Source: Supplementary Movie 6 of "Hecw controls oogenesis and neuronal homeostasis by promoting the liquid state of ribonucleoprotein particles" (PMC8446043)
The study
The authors study Hecw, a Drosophila ubiquitin ligase, in ovaries and neurons, using mutant flies. Part of the work examines ribonucleoprotein (RNP) granules in egg chambers.

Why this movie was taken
It is one of two example FLIP (fluorescence loss in photobleaching) recordings from Hecw knockout flies; two other movies show the wild type. The egg chamber is dissected from a 3-day-old female and imaged live in oil on a spinning-disk confocal (60x). The only marker is Me31B::GFP, an RNP granule protein that is also present in the cytoplasm; it is displayed in red here. Single panel. By the methods, five images were taken before bleaching, then a 4 x 4 µm square was bleached with a 488 nm laser every 5 s (100 times), with an image every 2.5 s for about 8 min. The frames shown have no printed clock, scale bar or mark for the bleached square, so its position is not known from them.

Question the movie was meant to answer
How does Me31B::GFP fluorescence behave over time in the bleached square, and in granules and cytoplasm outside it, during repeated bleaching?

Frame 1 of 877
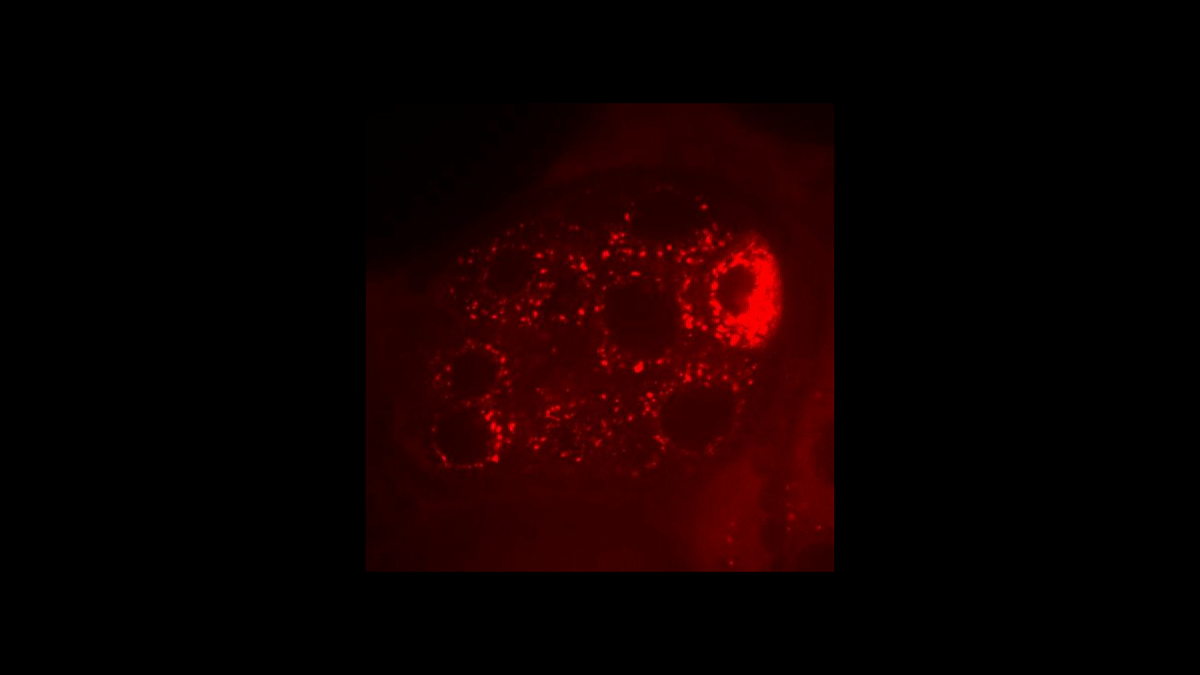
This egg chamber is a germline cyst of nurse cells feeding one oocyte through cytoplasmic bridges, and its maternal mRNAs are packaged with Me31B, a DEAD-box RNA helicase that in other work represses translation. The nurse cells hold Me31B::GFP in discrete RNP granules, many ringing the large nuclei, which exclude the protein and appear as dark discs, and others scattered through dimmer cytoplasm. The oocyte, at the posterior end, is by far the richest in Me31B: the protein is packed around its nucleus and densest on the posterior side, as expected if nurse-cell RNPs are carried in along microtubules and retained. Its small size suggests a pre-vitellogenic or early mid-oogenesis chamber. The surrounding follicle cells show little signal.

Granules like these are generally condensates whose proteins can exchange with the cytosol. Repeatedly bleaching one small square tests this: if Me31B moves freely, granules and cytoplasm outside should dim as their molecules pass through the square; if it is held tightly, distant granules should stay bright. Without Hecw, that exchange may be altered. By the methods, this first image precedes bleaching, and granules are bright throughout the nurse cells with no obvious depleted patch, giving the baseline for later loss.

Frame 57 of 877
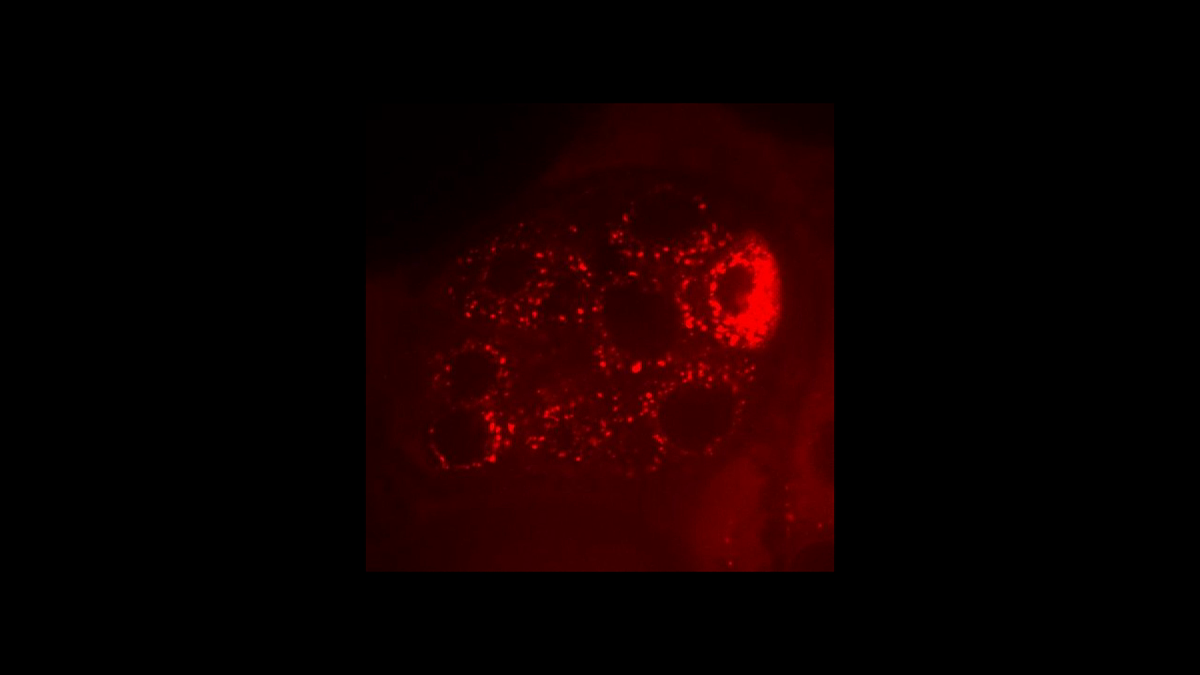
Bleaching has probably begun, opening a local sink for fluorescent Me31B in the cytoplasm between the nurse-cell nuclei, just anterior to and above the large central one. A bright granule there persists at first, then abruptly disappears, and the surrounding cytoplasm darkens and stays dark to the end of the interval. The loss is confined to one small patch that does not refill, so it looks like the bleached square rather than granule transport or disassembly. Its onset also fits five pre-bleach images, if movie frames are spaced evenly.

Granules just outside the patch remain bright, as do those around distant nuclei and in the oocyte. So far, then, their Me31B has not measurably drained through the sink. That could mean slow release from granules, but after so few pulses even exchanging molecules may not have had time to reach the square. Many granules keep their positions relative to the nuclei, arguing against vigorous streaming here.

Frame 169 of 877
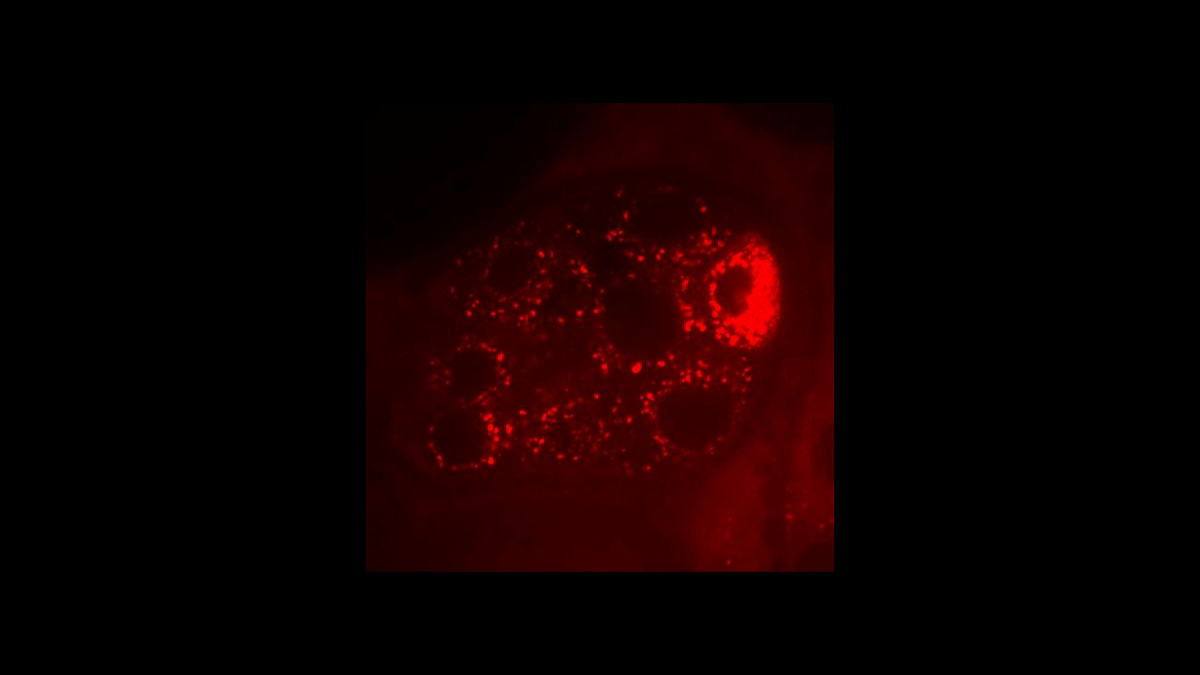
The bleached square continues to act as a sink, and the nurse cell around it is losing its soluble Me31B first. The patch stays empty, and cytoplasm bordering it has dimmed by about a quarter, an underestimate because out-of-focus haze adds to the signal. The haze over the central nucleus also fades a little on the side facing the patch, probably because dimmer cytoplasm lies above and below it.

Granules nearest the square respond later: after about 17 pulses they keep roughly 85% of their summed signal. The small granule at the nuclear edge facing the patch is the clearest exception. It holds steady at first, then loses nearly half its brightness in the second half of the interval, which could mean Me31B is leaving it for the depleted cytosol, although a slight drift out of focus would look similar.

The large granule on the far side of the central nucleus stays bright, as do those around the more anterior nuclei and in the oocyte. Their cytosol has hardly dimmed, so they say little yet about exchange, but their steadiness shows that imaging light is not bleaching the chamber noticeably. Granules shift only short distances, so few are carried into the sink whole.

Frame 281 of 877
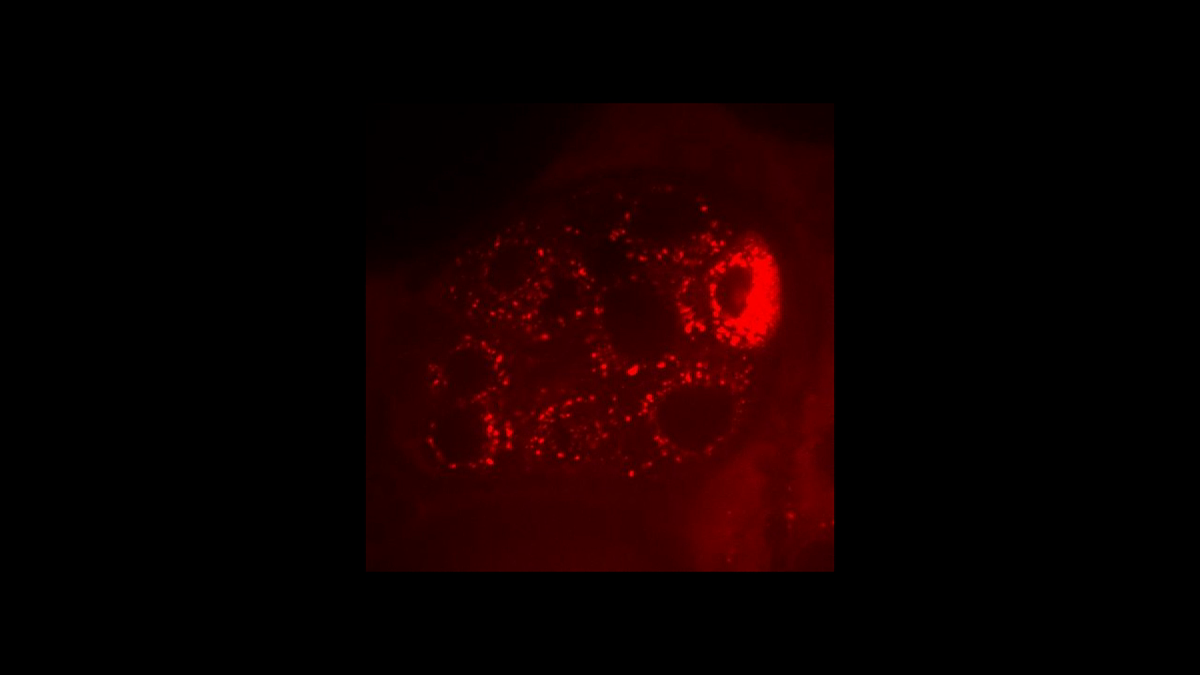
The RNP granules nearest the bleached square are now clearly losing Me31B, following the cytosol with a delay. Their summed signal falls from roughly 85% to 65% of its starting level, after about 30 pulses, while the cytoplasm around them darkens only a little further. That order fits Me31B leaving granules once the cytosol beside them is depleted, and fits direct bleaching by stray light less well, because that should have begun with the first pulses. The cluster on the dorsal border of the square and the small granule at the facing nuclear edge are both weaker, yet a bright granule just anterior to the square keeps its full signal beside dark cytosol. Exchange is therefore slow or incomplete, and probably differs between granules.

Granules farther away stay bright, including the large one beyond the central nucleus, which merely changes outline. Around two nurse-cell nuclei, one just anterior to the central nucleus and one in the lower cluster, granules now form clearer rings. This is probably a small focal or tissue shift, not new assembly, so dimming of any single granule is weak evidence. The oocyte shows no measurable loss, as expected if the sink has not reached it.

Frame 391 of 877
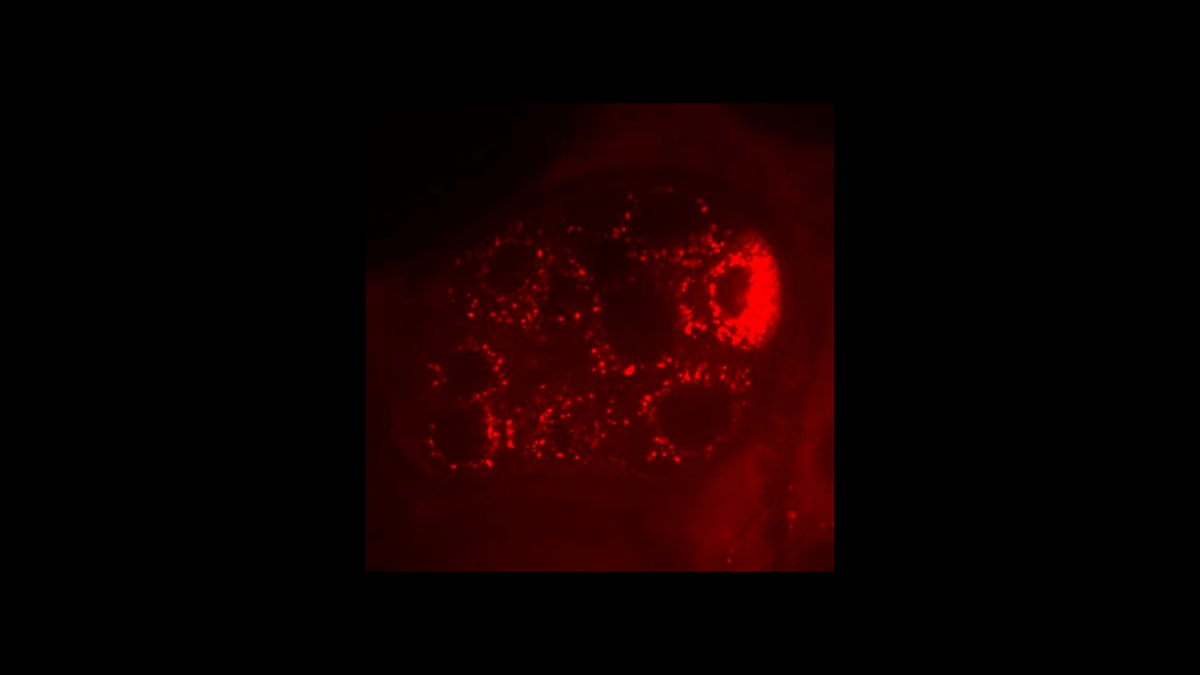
Granule-bound Me31B keeps draining close to the bleached square, while granules elsewhere in the nurse cells keep their signal. After about 43 pulses, granules nearest the square hold only a little over half of their starting Me31B, and those in the next zone out about 70%. The small granule at the facing edge of the central nucleus is now barely visible, the cluster on the dorsal border of the square has faded further, and several granules between the square and the oocyte look weaker. The loss is graded with distance from the sink, as expected if granules release Me31B into cytosol that the square keeps depleted, although scattered bleaching light could add to it.

The large granule beyond the central nucleus stays bright, as do those around the distant anterior nuclei. The cytosol around them has barely dimmed, so their brightness shows that the sink has not reached them and cannot tell tight binding from free exchange.

In the lower cluster, a ring of granules breaks into scattered spots, and a granule at the chamber's edge fades out within about 20 seconds, far from the square. Both probably reflect movement through the focal plane rather than disassembly.

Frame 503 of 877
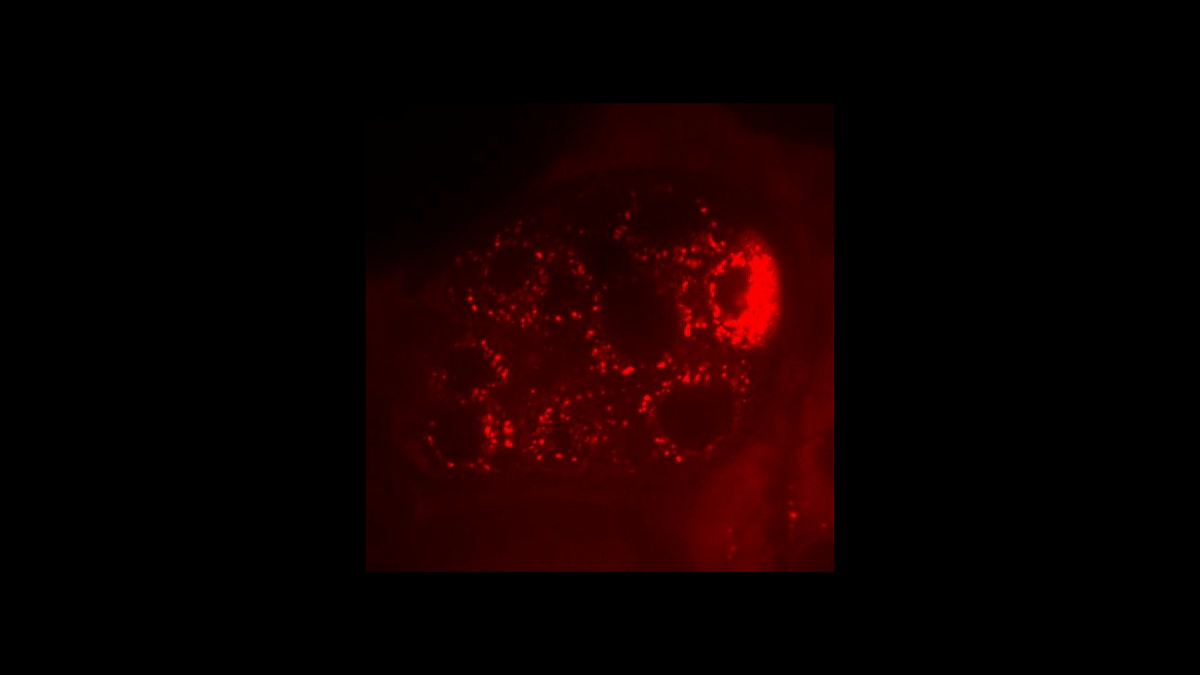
The sink has emptied roughly half of the granule Me31B close to it, and this loss now slows. After about 56 pulses, granules nearest the square still hold about half of their starting signal in strongly darkened cytosol, so what remains is leaving slowly or is replaced from better-filled cytoplasm. The bright granule just anterior to the square dims only modestly, although the cytosol beside it has lost a third of its signal.

Some granules on the outer side of a distant anterior nucleus also weaken, while those on its opposite side do not. A focal shift is the likely reason: the summed signal of distant granules does not fall, so general bleaching by imaging light is not draining them.

The large granule beyond the central nucleus stays bright but stretches from a compact body into a longer, lobed one. It may be deforming as a soft condensate, or two touching granules may be shifting; the frames do not show a clear fusion or split. Most neighbours hold their places around the nuclei, so whole granules are still not streaming into the square.

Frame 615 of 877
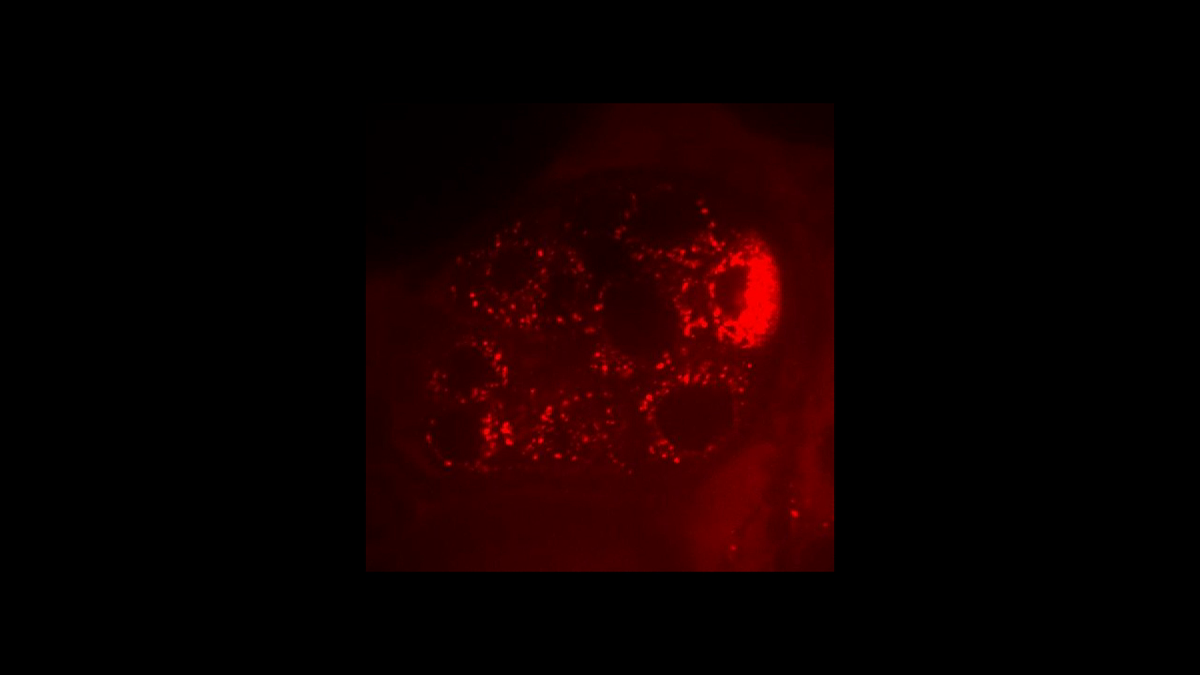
Granules bordering the square continue to give up Me31B, including one that had long held out. The bright granule just anterior to the square, nearly steady through most of the bleaching, loses about 40% of its brightness during this interval, long after the cytosol beside it went dark. This looks like delayed release, though a change of focus could have the same effect on one granule. After about 69 pulses, granules nearest the square retain roughly 40% of their starting Me31B, while those around distant nuclei and in the lower cluster remain distinct.

The large granule beyond the central nucleus, so far the steadiest, gradually dims and resolves into several smaller spots. It may have been a cluster of touching granules now separating, or it may be fragmenting or leaving focus. Draining into the sink is less likely, because the cytosol around it is undimmed and granules right beside it stay bright. Another granule on the anterior edge of that nucleus also fades, while one nearer the square brightens. Such opposite changes fit small movements through the focal plane better than release. Granules behind the central nucleus rearrange too, but they remain local and are not streaming into the square.

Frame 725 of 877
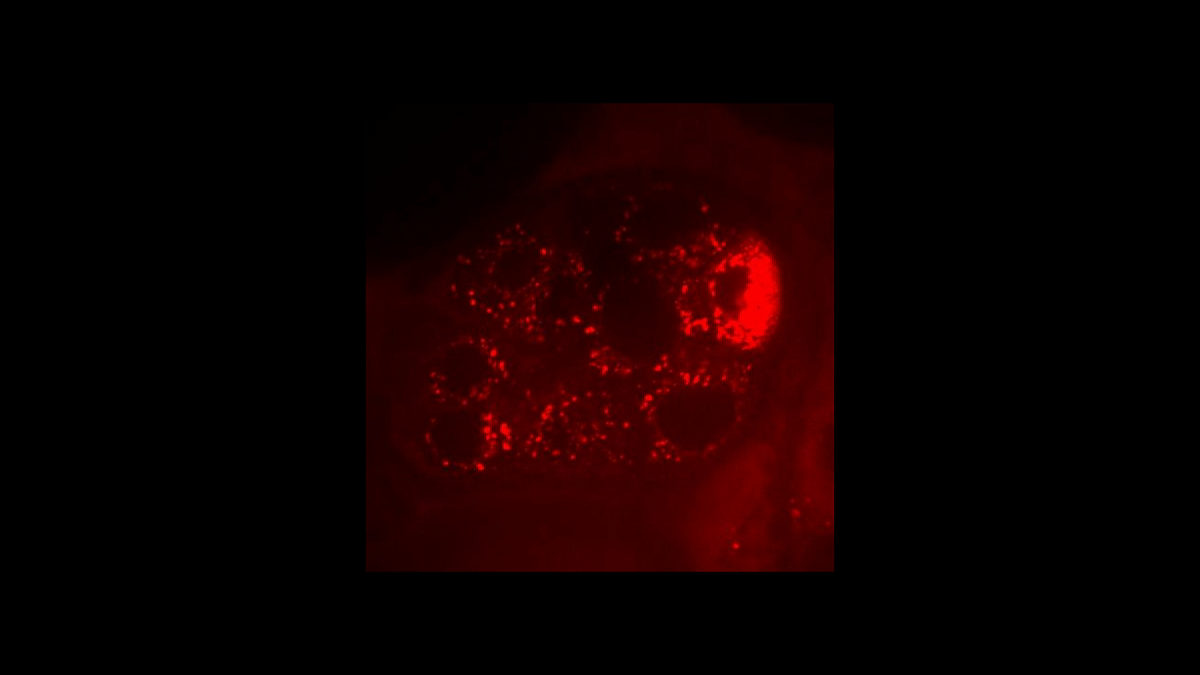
Granules nearest the square keep draining slowly while distinct Me31B granules persist in the rest of the nurse cells. After about 82 pulses the nearest ones hold only a little over a third of their starting signal, and those in the next zone out less than half. The cytosol around them has almost stopped dimming, so granule Me31B now lags well behind the soluble pool but follows it down. The darkened cytoplasm between the square and the central nucleus almost merges with that nucleus, which normally stands out by excluding Me31B.

Other granules get brighter. One at the anterior edge of the central nucleus strengthens, and another appears partway through at the margin of the lower cluster and persists. Bleached Me31B cannot regain fluorescence this way, so these granules probably moved into focus or gathered unbleached protein from nearby; the first is simpler, because granules around the anterior nuclei also shift, and some that had faded there are bright again. Single-granule brightness therefore remains a poor measure of exchange, but the summed loss is confined to the surroundings of the sink, which focal movement alone would not explain.

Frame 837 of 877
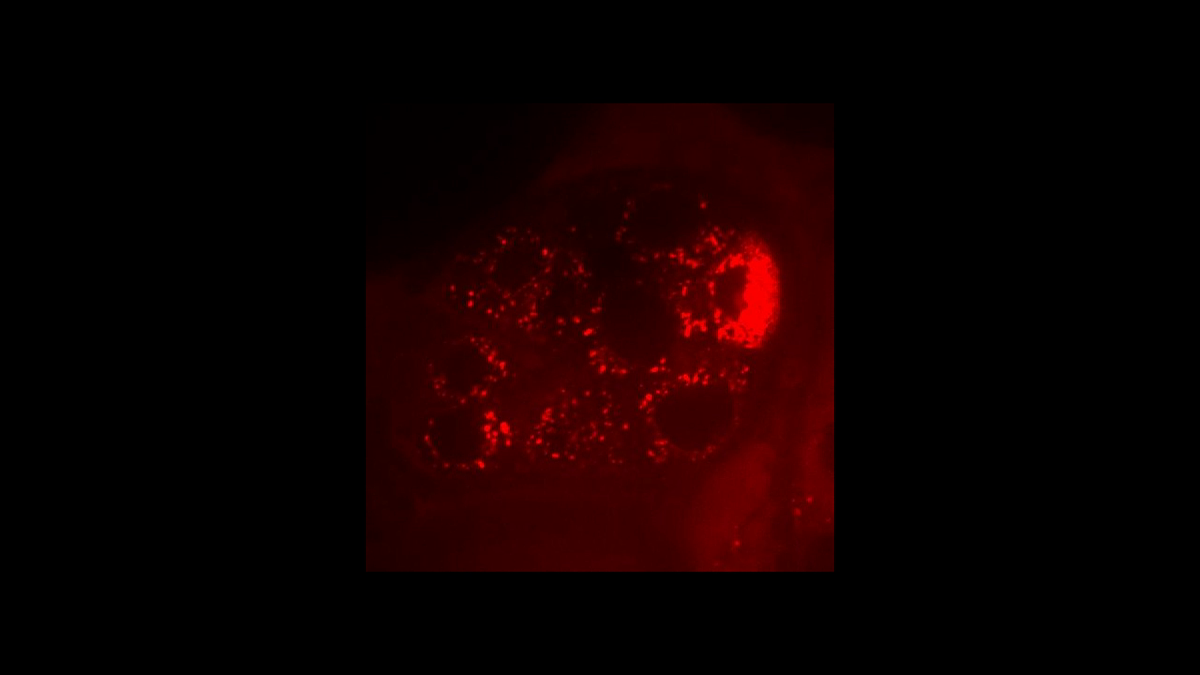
The clearest granule loss remains around the square, where roughly 30% of the starting granule Me31B is left after about 95 pulses. The cytosol there stays drained, and the cluster on its dorsal border and granules on its oocyte side dim further. A few granules just anterior to the square persist beside dark cytosol, so part of their Me31B is probably held or released slowly.

Granules at the anterior edge of the central nucleus remain bright, but the cytosol beside them has dimmed far less than that next to the square. Their survival therefore says less about how tightly Me31B is held.

Away from the sink, granules on the outer side of one distant anterior nucleus weaken somewhat, while those on its opposite side stay bright. Similar one-sided weakening there was reversed earlier, so tilt or movement through focus explains it better than drainage. Granules in the lower cluster shift among their neighbours without a resolved fusion.

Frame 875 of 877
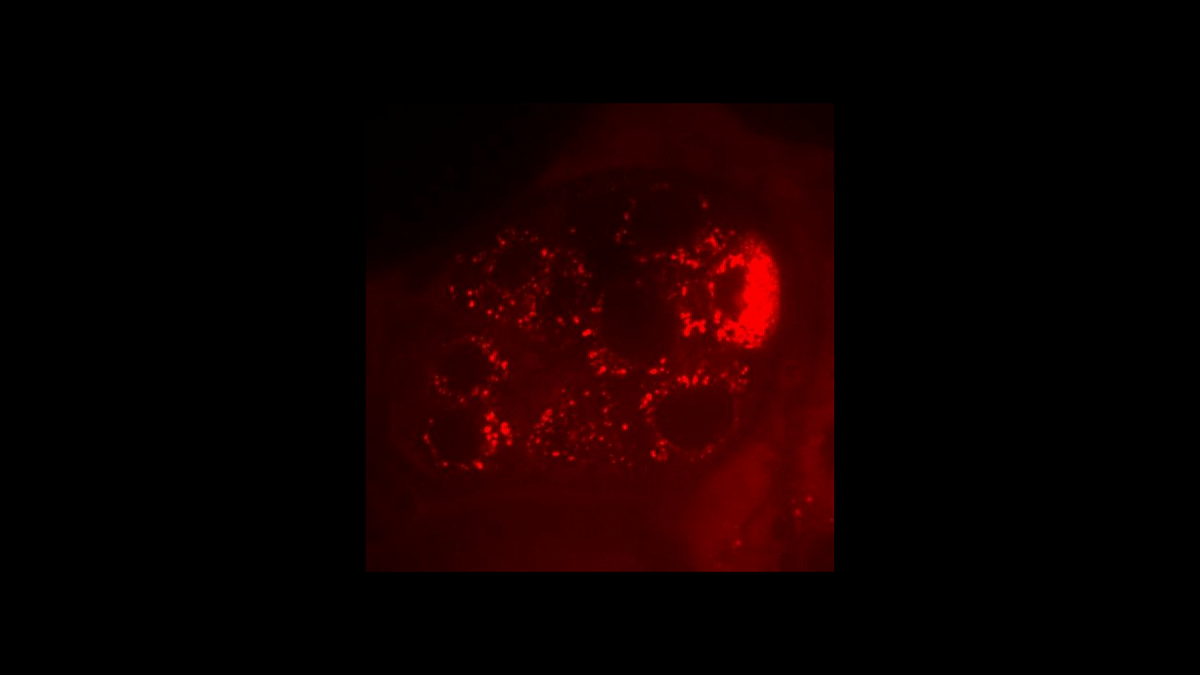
Over this last stretch, about 22 seconds and four or five pulses, the system barely changes. The cytosol around the square stays drained, while the remaining granules beside the central nucleus and throughout the nurse cells hold their Me31B. Small outline changes probably reflect touching granules jostling or shifting focus, so they do not support fusion.

The movie therefore ends with two pools that drained at different speeds. Soluble Me31B near the sink fell first and then levelled off; granules bordering the sink followed with a delay and have lost about two thirds of their signal, though a few still shine beside dark cytosol. Their Me31B thus appears exchangeable, but slowly or only in part. Granules elsewhere and the oocyte show no net loss. Nurse cells are separate cells joined by narrow ring canals, and cytoplasm far from the square is undimmed, so those granules were hardly exposed to depleted cytosol. They serve instead as a control showing that imaging alone did not bleach the chamber. Whether losing Hecw slows this exchange cannot be judged from this movie alone.

